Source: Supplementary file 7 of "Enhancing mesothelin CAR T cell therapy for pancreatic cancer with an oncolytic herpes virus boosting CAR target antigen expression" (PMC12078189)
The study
The authors built an oncolytic herpes simplex virus 1, HSV-MSLN, in which both γ34.5 genes are replaced by human mesothelin (MSLN), and tested it with mouse T cells carrying a chimeric antigen receptor against human MSLN (MSLN-CAR T cells) in mouse pancreatic cancer models.

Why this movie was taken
To follow cultured mouse pancreatic cancer cells (KPC-RFP) over time under five conditions. Red is RFP in the cancer cells, over a grey transmitted-light image; T cells have no colour shown here. Top row, left to right: control, MSLN-CAR T cells only, HSV-MSLN only. Bottom row: HSV-MSLN + mock (untransduced) T cells, HSV-MSLN + MSLN-CAR T cells. Virus was added at MOI 0.5, and T cells 24 h later at 1:1. Live imaging, 20X objective, one image per hour for 36 h; the printed clock runs 00:00 to 00:36, read here as hours. Scale bars 100 µm.

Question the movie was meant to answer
How do the amount and appearance of the red cancer cells change over time in each condition, and do the conditions differ?

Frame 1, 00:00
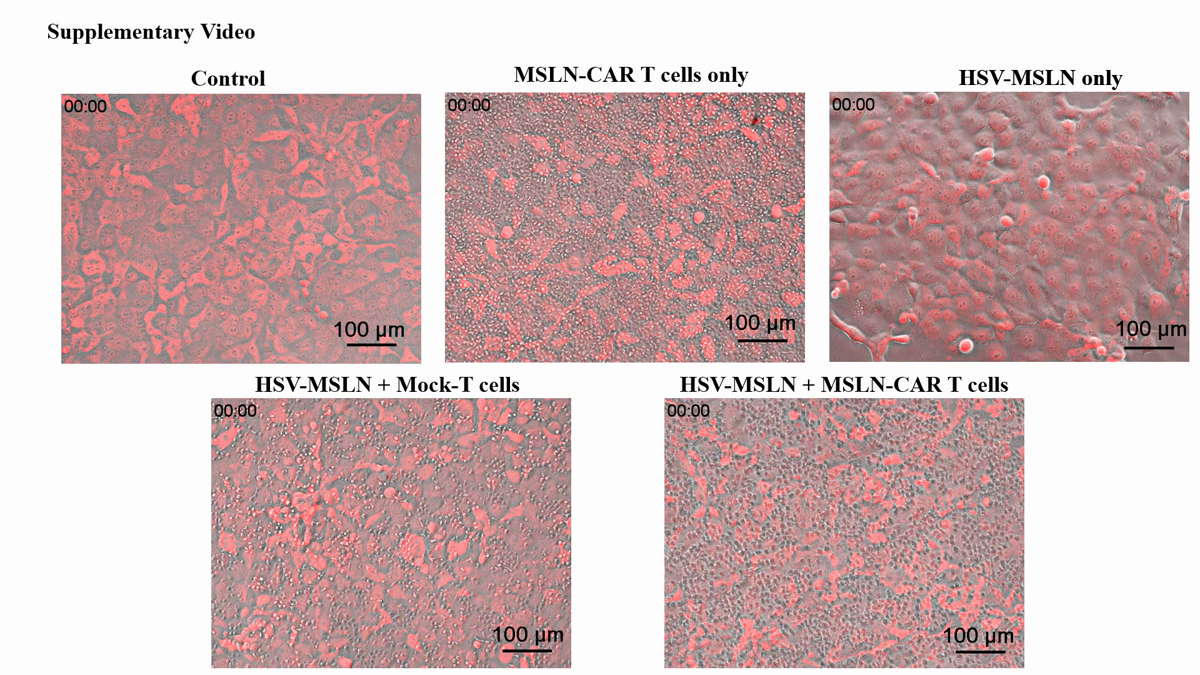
Mouse pancreatic cancer cells are growing here as adherent sheets, and RFP marks their cell bodies, so losing it would suggest death, lysis or detachment. HSV-1 normally uses γ34.5 to keep protein synthesis running against the host PKR response; without it, the virus is attenuated and depends on cells whose antiviral defence is weak, as in many tumours. Infected cells should also make human mesothelin, giving the CAR T cells a surface target that these mouse cells would otherwise probably lack. CAR binding typically triggers perforin and granzyme release, so the comparison separates viral killing, antigen-independent T-cell effects and virus-directed CAR killing.

At the start, tumour cells persist in all five conditions. Control cells are well spread, and the virus-only sheet is largely continuous, with flat cells, clear nuclei and only a few rounded, refractile cells that could be dividing, infected or dying. Small round T cells already crowd the three wells that received them, so the clock probably starts after T-cell addition, about a day into infection. With virus plus CAR T cells, the tumour cells already look more irregular and broken up, which may be early killing or simply overlying T cells. Starting density and RFP brightness differ between wells, so each is best judged against its own start.

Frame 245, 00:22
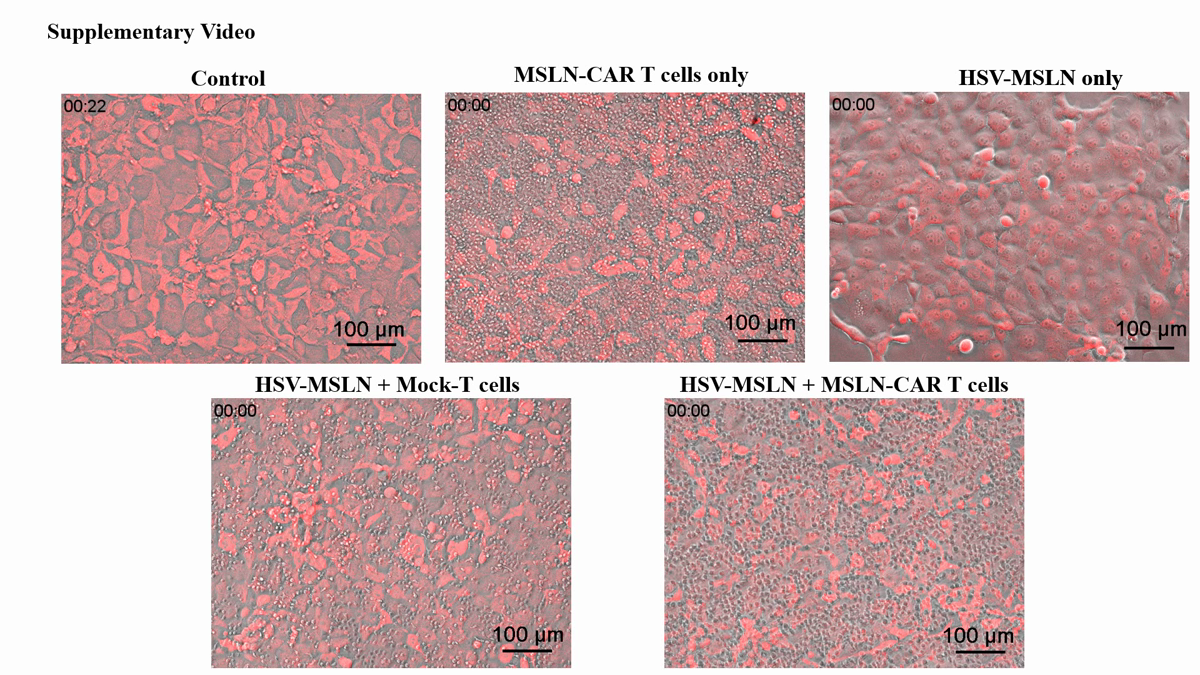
Left untreated, the control tumour cells keep a viable, crowded sheet for 22 hours, which sets the baseline for this assay. RFP-bright area grows from about 37 to 44% of the field, and neighbours shift and reshape. Narrower, angular or spindle-shaped RFP-bright cells become more common, packed edge to edge among broad, RFP-dim ones that persist. Proliferation and migration using up the remaining space would explain this, with RFP accumulating in healthy cells, although I can't trace individual divisions at this sampling.

Small, round, RFP-bright bodies gather in clusters on the sheet. Some are already present by 6 hours; a focus change at about 8 hours makes them stand out abruptly, but they also become more numerous by 22 hours. Some may be cells rounding up for mitosis, but the smallest, clustered ones are more likely dying cells or fragments shed from a crowded culture. Some rounding therefore occurs without virus or T cells, so rounding alone can't be read as killing in the treated wells; loss of the attached sheet would be stronger evidence.

The other four wells are still held at 00:00, so their unchanged appearance says nothing about treatment.

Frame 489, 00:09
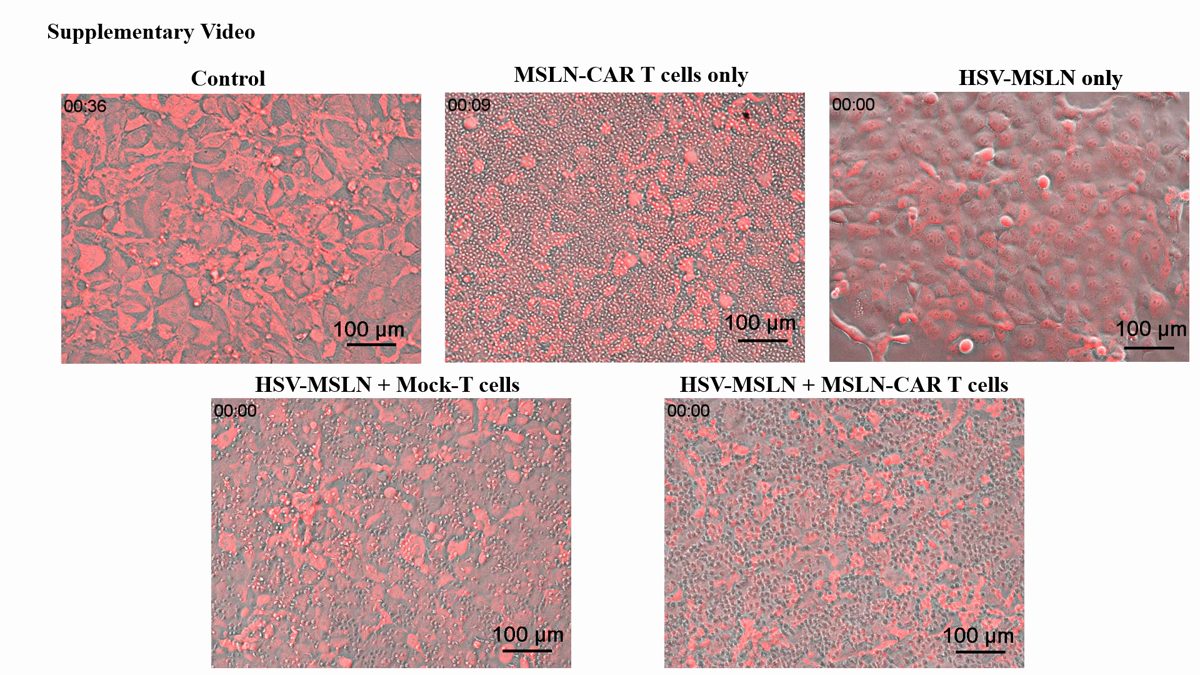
The untreated tumour cells stay attached and RFP-bright to the end of their 36 hours. The sheet keeps rearranging, with thin, stretched cells wedged between broad ones and more small round bodies scattered on top, but it neither thins nor opens up. RFP-bright area keeps rising, to about 53% of the field. Ongoing growth, movement and crowding, with limited cell loss, would explain this, so neither sheet collapse nor falling RFP in another well can be blamed on culture time alone.

The CAR T-only well now runs, and over its first 9 hours the tumour cells persist beneath a dense, fairly even carpet of T cells. RFP-bright cells shift and change outline, and many look more compact or irregular, but there is no obvious overall RFP loss. The T cells also don't gather into large clusters, as activated T cells often do. This fits a CAR with little human mesothelin to bind, although overlying T cells hide tumour-cell edges and slow killing could still emerge. The three virus wells have not yet started.

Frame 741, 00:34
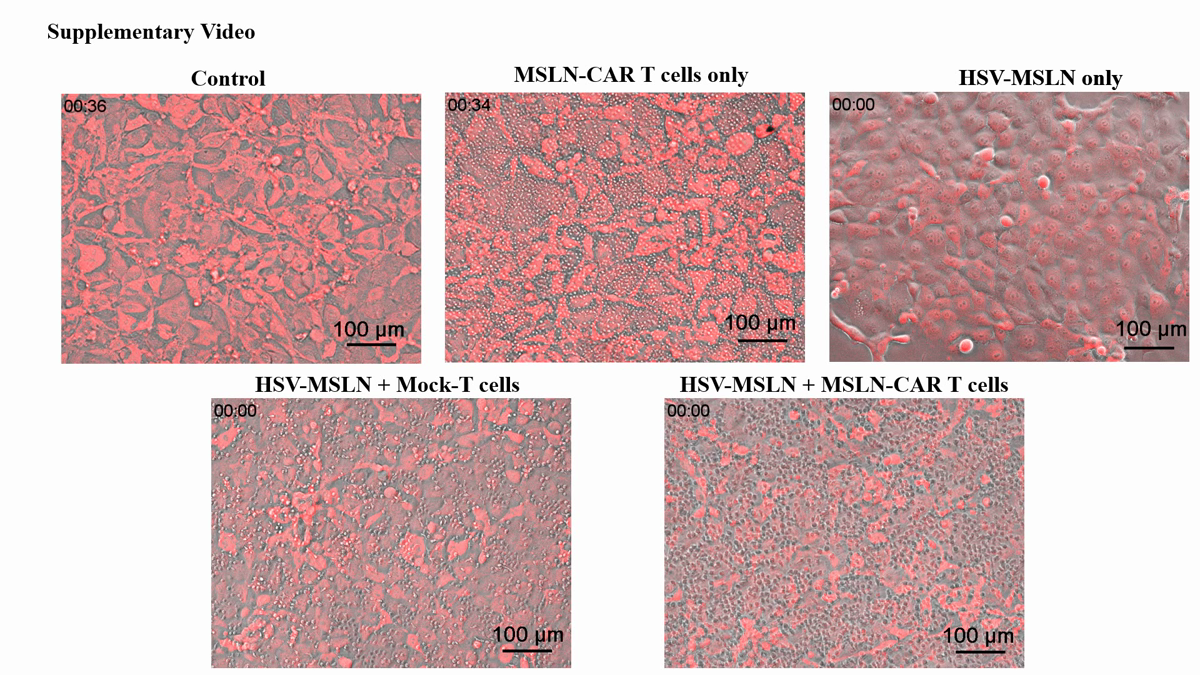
Without virus, the CAR T cells fail to clear the tumour cells, and the tumour layer gains ground beneath them. RFP-bright area climbs from about 28% of the field at 9 hours to 43% by 17 hours, its steepest stretch, then more slowly to about 53% by 34 hours, much as in the untreated control. Compact or irregular cells give way to broad, angular ones with long shared borders. Spreading and proliferation would explain this, along with RFP accumulating in healthy cells; a small focus or exposure drift could add to the brightness, but not to the broader outlines.

The T cells stay small and round, without the large clusters expected of strong activation, although late on they leave some of the expanding RFP-bright cells less densely covered. The slow killing I left open at 9 hours therefore looks unlikely on this timescale, consistent with too little human mesothelin to trigger the CAR. Small groups of rounded, RFP-bright cells appear from about 21 hours, but the surrounding sheet stays attached, so these could be dividing or dying cells, as in the control. The virus wells are still held at their start.

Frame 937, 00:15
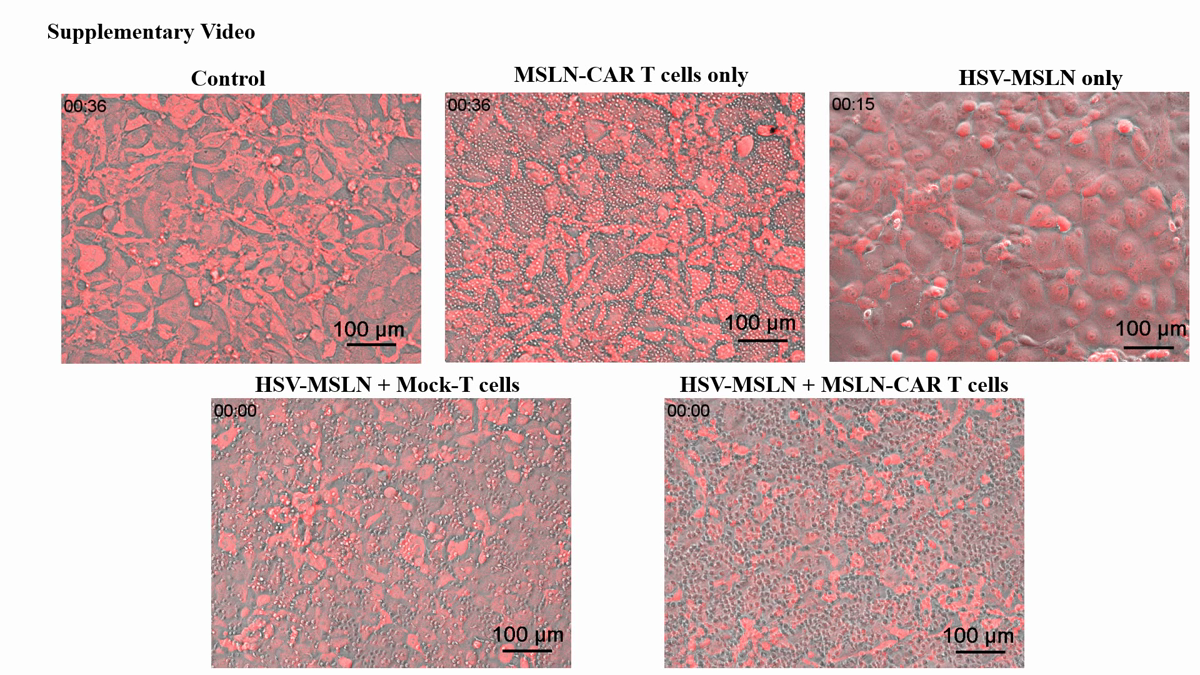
Virus alone is damaging scattered tumour cells without collapsing the sheet over this well's first 15 hours, roughly 24 to 39 hours after infection if the clock starts at T-cell addition. The layer is still growing at first: tumour cells spread across two bare gaps within about 2 and 5 hours, at least one rounded cell splits into a pair and flattens again within the first 2 hours, and RFP-bright area increases from about 9 hours. Rounded, RFP-bright cells are present from the start and come and go, and small clumps of shrunken, refractile bodies recur on the layer. By 15 hours many attached cells also look thicker and more domed, especially in one half of the field, yet they still touch their neighbours and keep clear nuclei and RFP.

Rounding is a typical HSV-1 effect as infection disrupts the cytoskeleton and adhesion, so some of these cells, especially the shrunken ones, are probably infected and dying, but mitosis and crowding clearly contribute. At MOI 0.5 many cells would escape the first round, and losing γ34.5 probably limits later spread. Surviving cells could still display mesothelin, which this movie doesn't label.

The CAR T-only layer stays attached through 36 hours; both combination wells remain at their start.

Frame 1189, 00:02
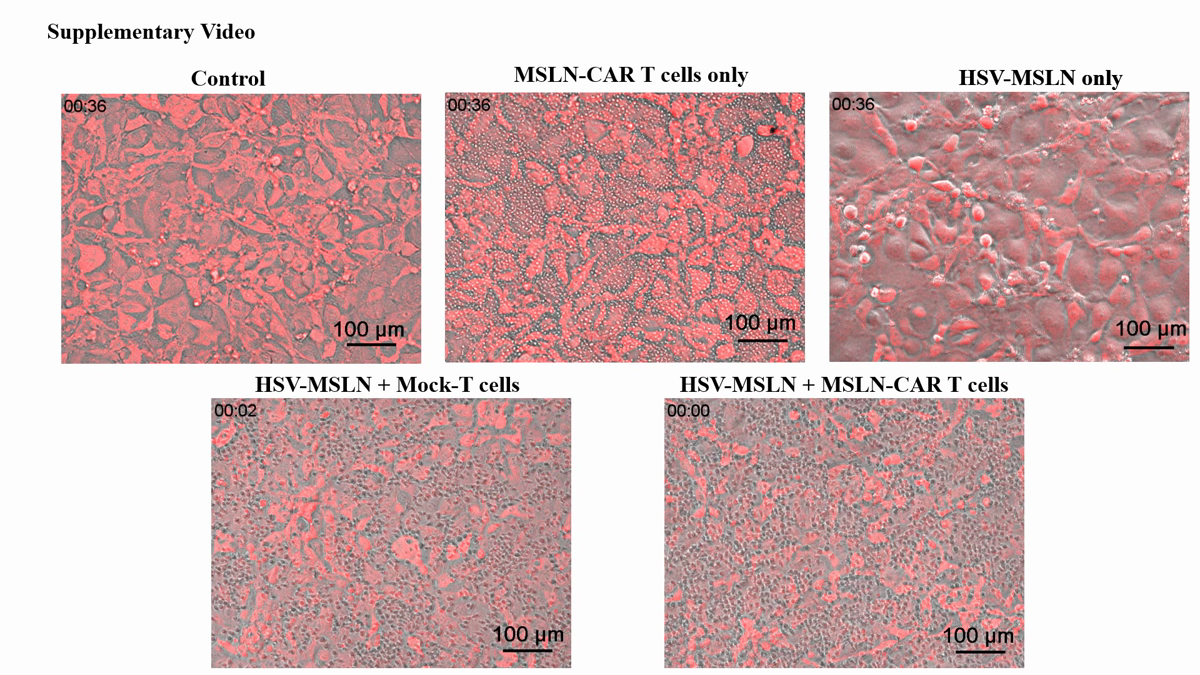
Virus alone keeps injuring tumour cells to 36 hours, but still leaves a mostly attached, RFP-positive layer. RFP-bright area keeps rising to about 36% of the field near 22 hours, then falls to about 30%, whereas it never fell this way in either virus-free well. Dying or paler infected cells would explain that reversal, although the transmitted-light image also brightens after about 24 hours. Until about 23 hours, much of the layer keeps its cobblestone packing and clear nuclei. From about 26 hours, rounded, refractile cells and fragments accumulate in both halves of the field, in irregular foci and strings. This late damage would fit slow, local rounds of infection by a γ34.5-deleted virus, although crowding also sheds cells.

Unusually broad, pale cells appear from about 17 hours and are widespread by 36 hours, among spindle-shaped cells. Broad, RFP-dim cells also lie in the untreated sheet, so they are not specific to infection. Spreading into vacated space is likely; cell fusion is possible, but I can't see membranes merging.

The mock T-cell well has now reached 2 hours without obvious tumour loss. Its T cells turn dark-centred, probably a focus change, and the tumour outlines now look as patchy as the CAR combination well's starting image, weakening my earlier suggestion of early killing there. That well remains at its start.

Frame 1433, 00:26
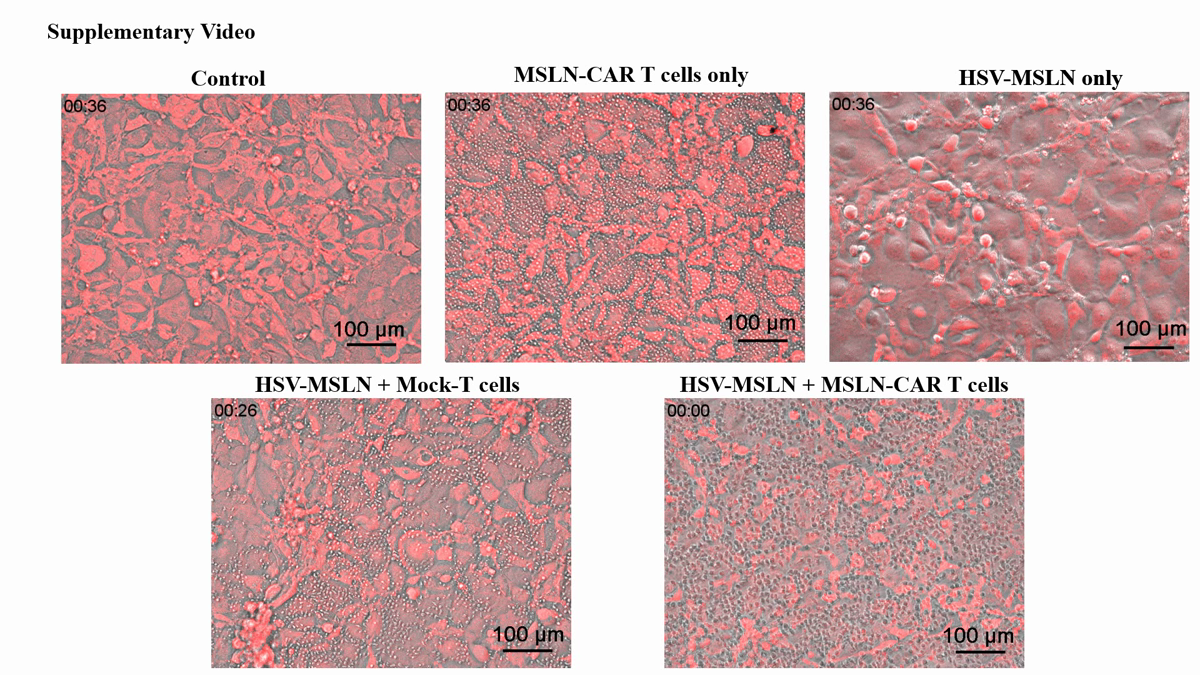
Virus plus mock T cells leaves most of the tumour layer alive through 26 hours, while damage seems to concentrate in a few foci. Two heaps of RFP-bright cells were already visible when this well started. One of them compacts and enlarges from about 10 hours, the other loosens and is rebuilt by about 14 hours, and a third forms by 8 to 10 hours, all becoming grape-like clumps. Cells losing adhesion as infection passes between neighbours would explain such foci, although crowded cells heaping up could look similar, and retained RFP means many have not yet lysed.

Between the foci, broad, flat tumour cells persist. RFP-bright area rises from about 26% of the field at 10 hours to 35% near 21 hours, well after the focus change between 5 and 6 hours, so continued spreading or growth probably contributes; by 26 hours it has begun to slip back.

The mock T cells don't stay evenly scattered. From about 9 hours they gather into loose patches, strongest around 14 to 17 hours, and many are elongated, as motile T cells are. The patches lie mostly over flat tumour cells rather than on the clumps, and the cells beneath don't round up together, so there is little sign of antigen-independent killing. Local chemokines or uneven adhesion could gather them. Without a CAR, they should not recognise virus-encoded mesothelin through that route. The CAR combination well is still held at its start.

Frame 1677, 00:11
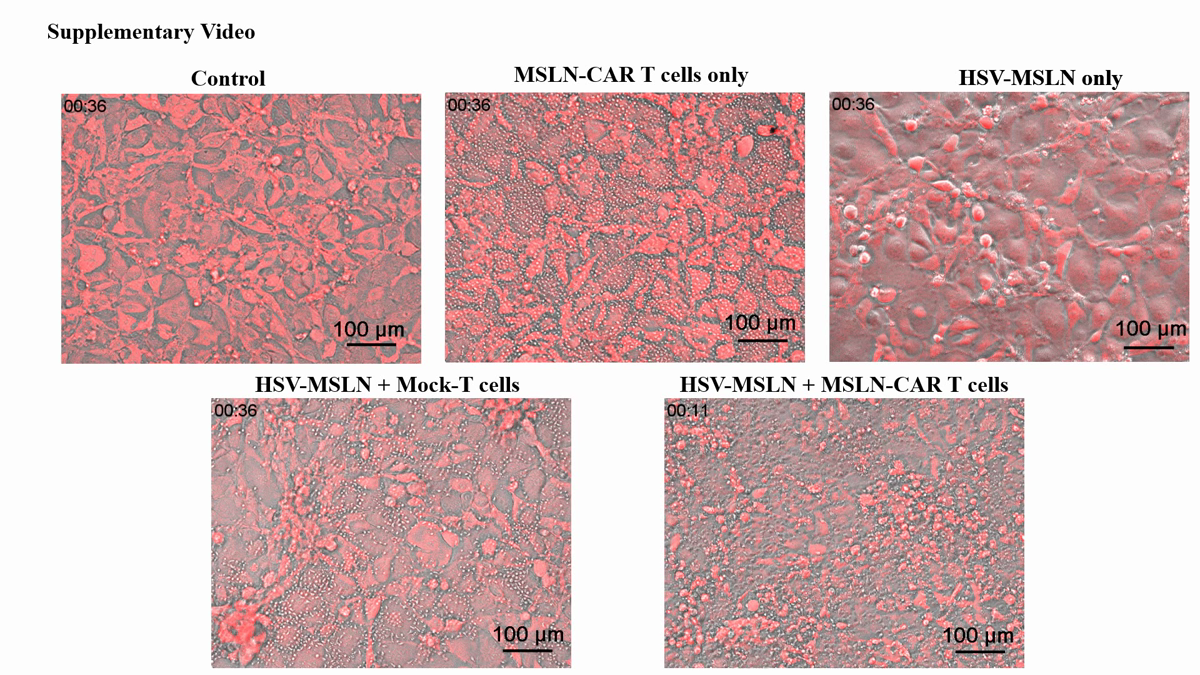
With virus plus CAR T cells, the tumour layer breaks down within hours, unlike in any other well. Little changes by 3 hours, but by 5 hours RFP-bright cells are already breaking into smaller, compact bodies, and by 7 hours many irregular, attached tumour cells have become separate, RFP-bright spheres. By 11 hours the spheres crowd into patches, mixed with small refractile fragments, while RFP-poor ground opens between them. A focus shift at about 5 to 6 hours changes how the T cells look, but the break-up starts before it. RFP-bright area is still near its starting value at 11 hours, so the cells are rounding and detaching before they lose RFP, and many have probably not yet lysed. CAR engagement of virus-encoded mesothelin, with perforin and granzymes triggering apoptosis, best fits this speed and the need for both virus and CAR, but the movie shows neither mesothelin nor caspase activity.

Virus plus mock T cells ends at 36 hours with its clumps tighter, but broad, flat tumour cells still attached between them. Many are paler: RFP-bright area has slipped back to about 27%, close to its start. Infection with non-targeted T cells therefore causes local damage without general collapse, making virus alone an unlikely cause of the rapid rounding. A CD19-encoding vaccinia virus showed the same logic: T-cell activation was seen only when virus antigen and CAR matched (PMC7183102).

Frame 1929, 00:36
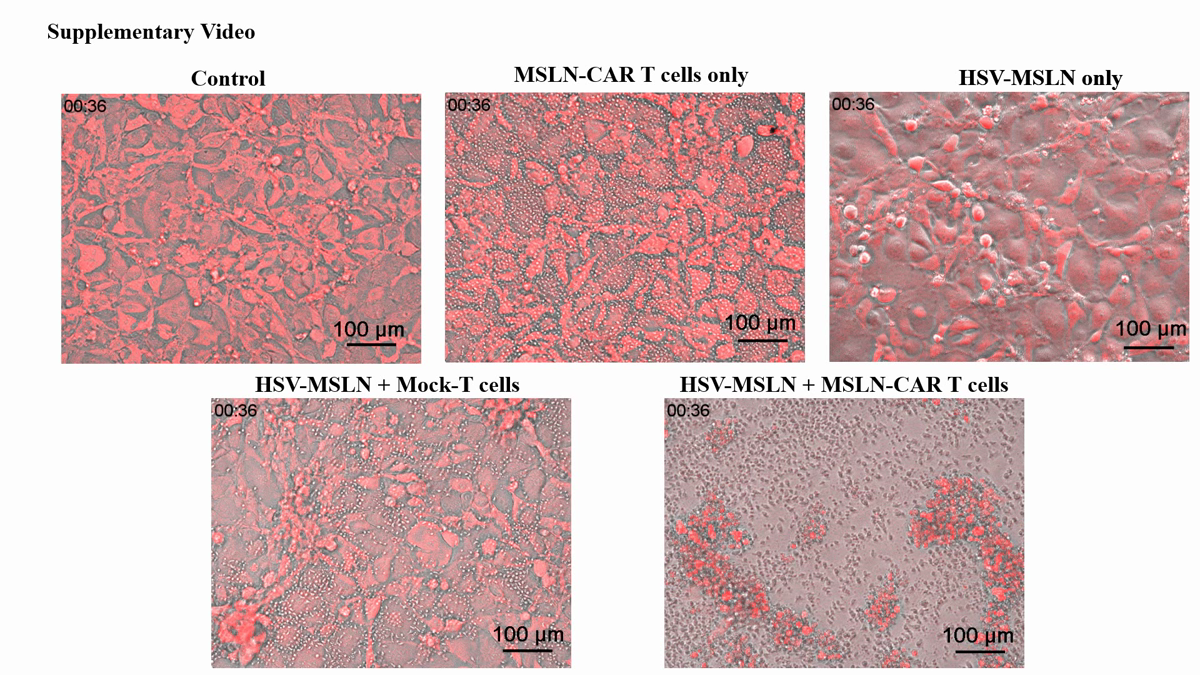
CAR T cells plus virus finish clearing the attached tumour layer, the only such collapse among the five wells. RFP, which had survived the early rounding, is now lost: RFP-bright area falls from about 22% of the field at 11 hours to 16% by 18 hours and 9% at 36. At 15 hours, rounded RFP-bright cells still lie among some spread ones. Spread cells become sparse by 21 hours, and by 25 to 27 hours only scattered elongated cells remain between growing clumps. One or two persist at 34 hours, but by 36 hours no clearly spread tumour cell is left. Clumps also merge, ending as a few long bands of small, rounded bodies, which look like dying cells and fragments gathered after losing adhesion; retained RFP means some may not yet have lysed.

T cells appear to mix into these clumps and look irregular or elongated across the cleared ground, fitting activated, motile cells, although focus changes around 16 to 17 hours. At MOI 0.5, about 40% of cells would be infected in the first round, so near-complete loss implies viral spread, bystander killing by cytokines or Fas ligand, or both. Virus-encoded mesothelin remains the best explanation, but a virus lacking it, paired with CAR T cells, would be needed to prove that.

